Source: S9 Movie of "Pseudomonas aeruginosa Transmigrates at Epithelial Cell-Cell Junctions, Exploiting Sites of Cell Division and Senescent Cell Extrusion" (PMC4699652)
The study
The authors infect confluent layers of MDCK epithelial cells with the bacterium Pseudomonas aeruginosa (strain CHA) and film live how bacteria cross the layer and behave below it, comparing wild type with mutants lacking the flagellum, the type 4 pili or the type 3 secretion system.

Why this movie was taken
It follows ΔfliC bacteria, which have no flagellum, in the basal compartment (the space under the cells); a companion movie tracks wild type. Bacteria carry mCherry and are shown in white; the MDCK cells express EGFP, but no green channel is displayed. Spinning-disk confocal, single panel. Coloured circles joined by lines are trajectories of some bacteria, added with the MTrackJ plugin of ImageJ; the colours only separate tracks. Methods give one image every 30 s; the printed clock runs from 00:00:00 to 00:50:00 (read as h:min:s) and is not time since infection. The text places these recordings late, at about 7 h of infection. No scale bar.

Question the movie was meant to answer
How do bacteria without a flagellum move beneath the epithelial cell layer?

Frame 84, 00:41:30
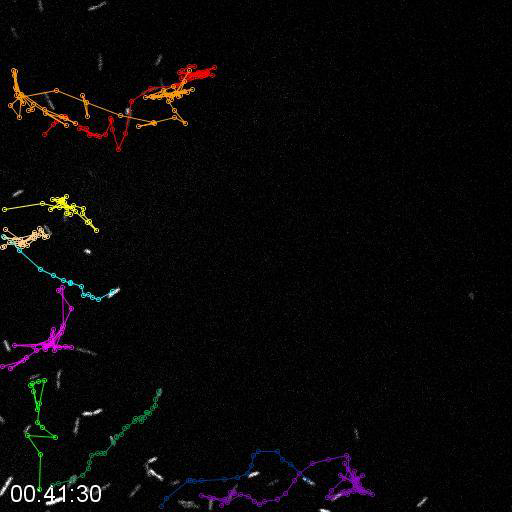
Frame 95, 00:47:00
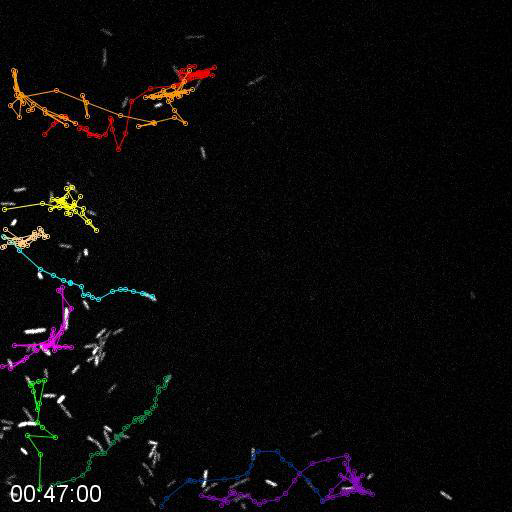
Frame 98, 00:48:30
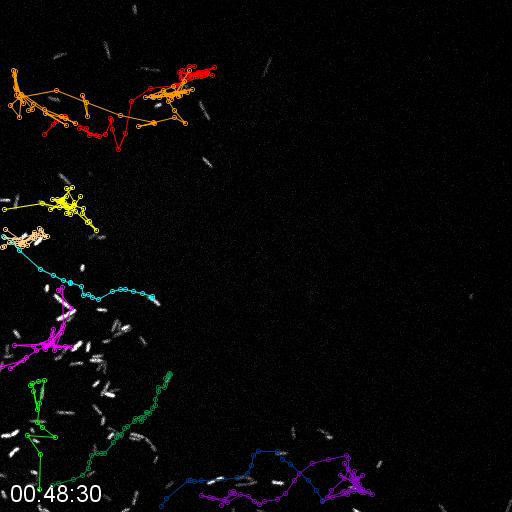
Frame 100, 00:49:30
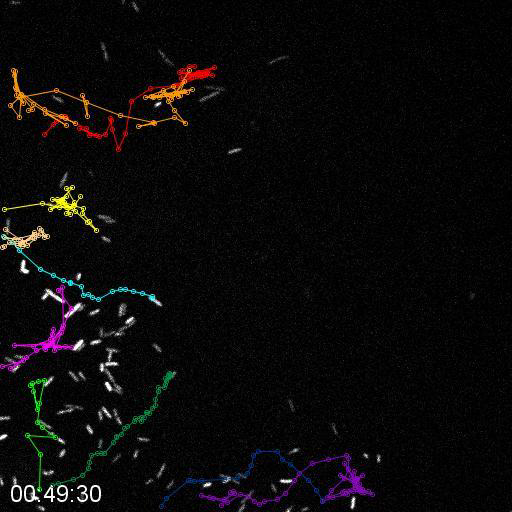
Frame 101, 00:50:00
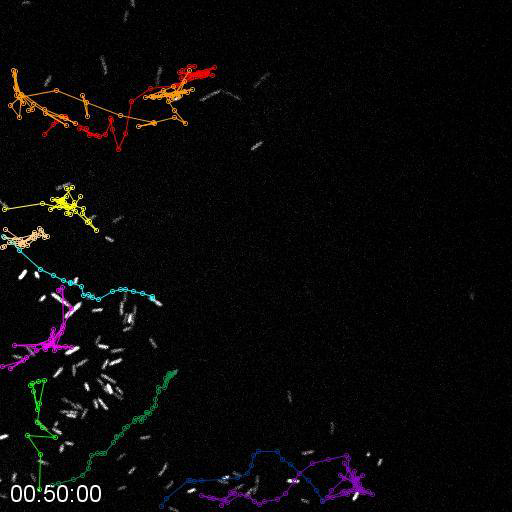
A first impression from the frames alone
Bacteria surge into one zone within minutes after 40 minutes of slow increase. Rods rise only gradually until about frame 84, then two- to threefold by frame 95 in this zone, while the far side stays nearly empty. Known doubling times make division too slow to explain this, so arrival dominates. A sudden change after slow seeding suggests a front reaching the field, or a threshold event such as host cell detachment opening a gap. Host cells are not displayed, so the trigger is a guess.

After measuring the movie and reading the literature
Late local crowding of flagellum-less bacteria under cells
In the last eight minutes of one movie, one patch under the cell layer came to hold about three times more visible flagellum-less bacteria, faster than division allows, but as a steepening of an invasion that was already fast rather than a clear sudden start.

Two things cannot be tested here: arrivals could not be counted directly, and no host channel is shown. What follows rests on one patch in one flagellum-mutant movie.

The rise is real. Rod area in the patch went from 681 px (frames 80-84) to 2382 (97-101), while the upper left rose about 1.5-fold, the bottom about 1.8-fold and the right not at all. It holds at least two-fold in 63 of 63 neighbouring windows, and 3.2-fold when even faint rods are counted. Rods there also became brighter, and the fold grows with threshold, so a local change of depth may contribute; other regions exclude a whole-field refocus.

'Sudden after slow' is not established. The patch was already doubling about every 10 min, and the field about every 13, before frame 84; afterwards the patch doubled in about 4 min. Earlier two-fold steps occurred with few rods. One exponential is rejected (p = 0.005), but the patch was chosen after the fact and the fitted break moves between 24.5 and 41.5 min.

Division is too slow, given doubling of 25 min or more (established knowledge). Rods must therefore have arrived, or come into focus. Objects increase first at the left edge (from frame 90), then further in, then near the margin, which fits arrival from the left, but the linker saw mainly interior appearances. The margin did move at about frames 80-85, carried by only 1-3 objects. That is too few to claim a front or an opened gap.

Rapid filling is seen in 3 of 3 wild-type movies opened. S8 has stronger local rises. In S6 and S7 fields fill while actin or focal contacts fade, and under the one S7 cell watched rods follow the loss of contacts. Extending that cause to this mutant is inference.

The source paper describes pioneer, cohort, radial spread and loss of host adhesion for wild type. For this mutant it describes stochastic, delayed invasion by individuals without rafts. The mutant twitches but does not swim. No count over time is plotted for this movie. The late groups of rods are no more clustered than random scatter (0 of 10 frames from 91 to 101), so they do not challenge the paper.

What is left as new is small: one local steepening in a flagellum-mutant invasion, of a kind known for wild type.

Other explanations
1. Local depth change (about 20%): rods already present above the plane came into focus, or the cell base lifted or dropped. For: brightening in the patch, fold rising with threshold, and the many interior appearances; S3 Fig shows bacteria do deform the cell base. Against: still 3.2x at the lowest threshold; upper-left and bottom rods change little, so not a whole-field refocus. Needs z-stacks; cannot be run.
2. Abrupt host detachment opening a gap at about 41 min (about 10%). For: margin moved at frames 80-85. Against: the step is 1-3 objects, the break time is unstable, growth was already fast, and mean MDCK retraction with this mutant is small at 7 h (Fig 1E). Junction disruption at 7 h is shown (S2 Fig), so it is not excluded. Needs the host channel; cannot be run. It could also be the trigger behind the best reading.
3. Division alone (under 3%): too slow; median object length 12.8 to 13.5 px shows no wave of short daughters.
4. Display or repeated frames: no zero frame difference in the sampled frames, background median 2-3 throughout; rejected.

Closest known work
PMC4699652 (source; opened): same movie; cohort entry and steep filling in wild type. Left as new: one local steepening in the flagellum mutant, not described there.
PMC5770805 (passages opened): review, first bacterium then a cohort, which it attributes to chemotaxis; no mutant filling in the passages read.
PMC10062669 (passages opened): review, cohort entry, toxin-driven retraction, radial spread using pili and flagella; no mutant filling in the passages read.
PMC6703432 (abstract opening only): pili-driven motion inside epithelial cells; different compartment.

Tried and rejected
Whole-field refocus. Repeated frames or background change. Arrival count by linking rods over 30 s: too gappy to use. Dating the break: unstable. 'A single pioneer', as I first read the pictures: counts show 1-5 objects, so dropped. Large front step: narrowed for the same reason. Raft test: the first version, with track lines unmasked, gave an excess at frames 70, 80, 84 and 88 (4 of 4 tested before 91); with the lines masked the first three fall to 0.00 and only 88 stays at the border. Late frames show no excess in the masked test; in the unmasked one none of frames 93-101 exceeded its 95th percentile. S8 comparison: its clock steps 1 min per frame and track masks differ, so the folds are only roughly comparable.

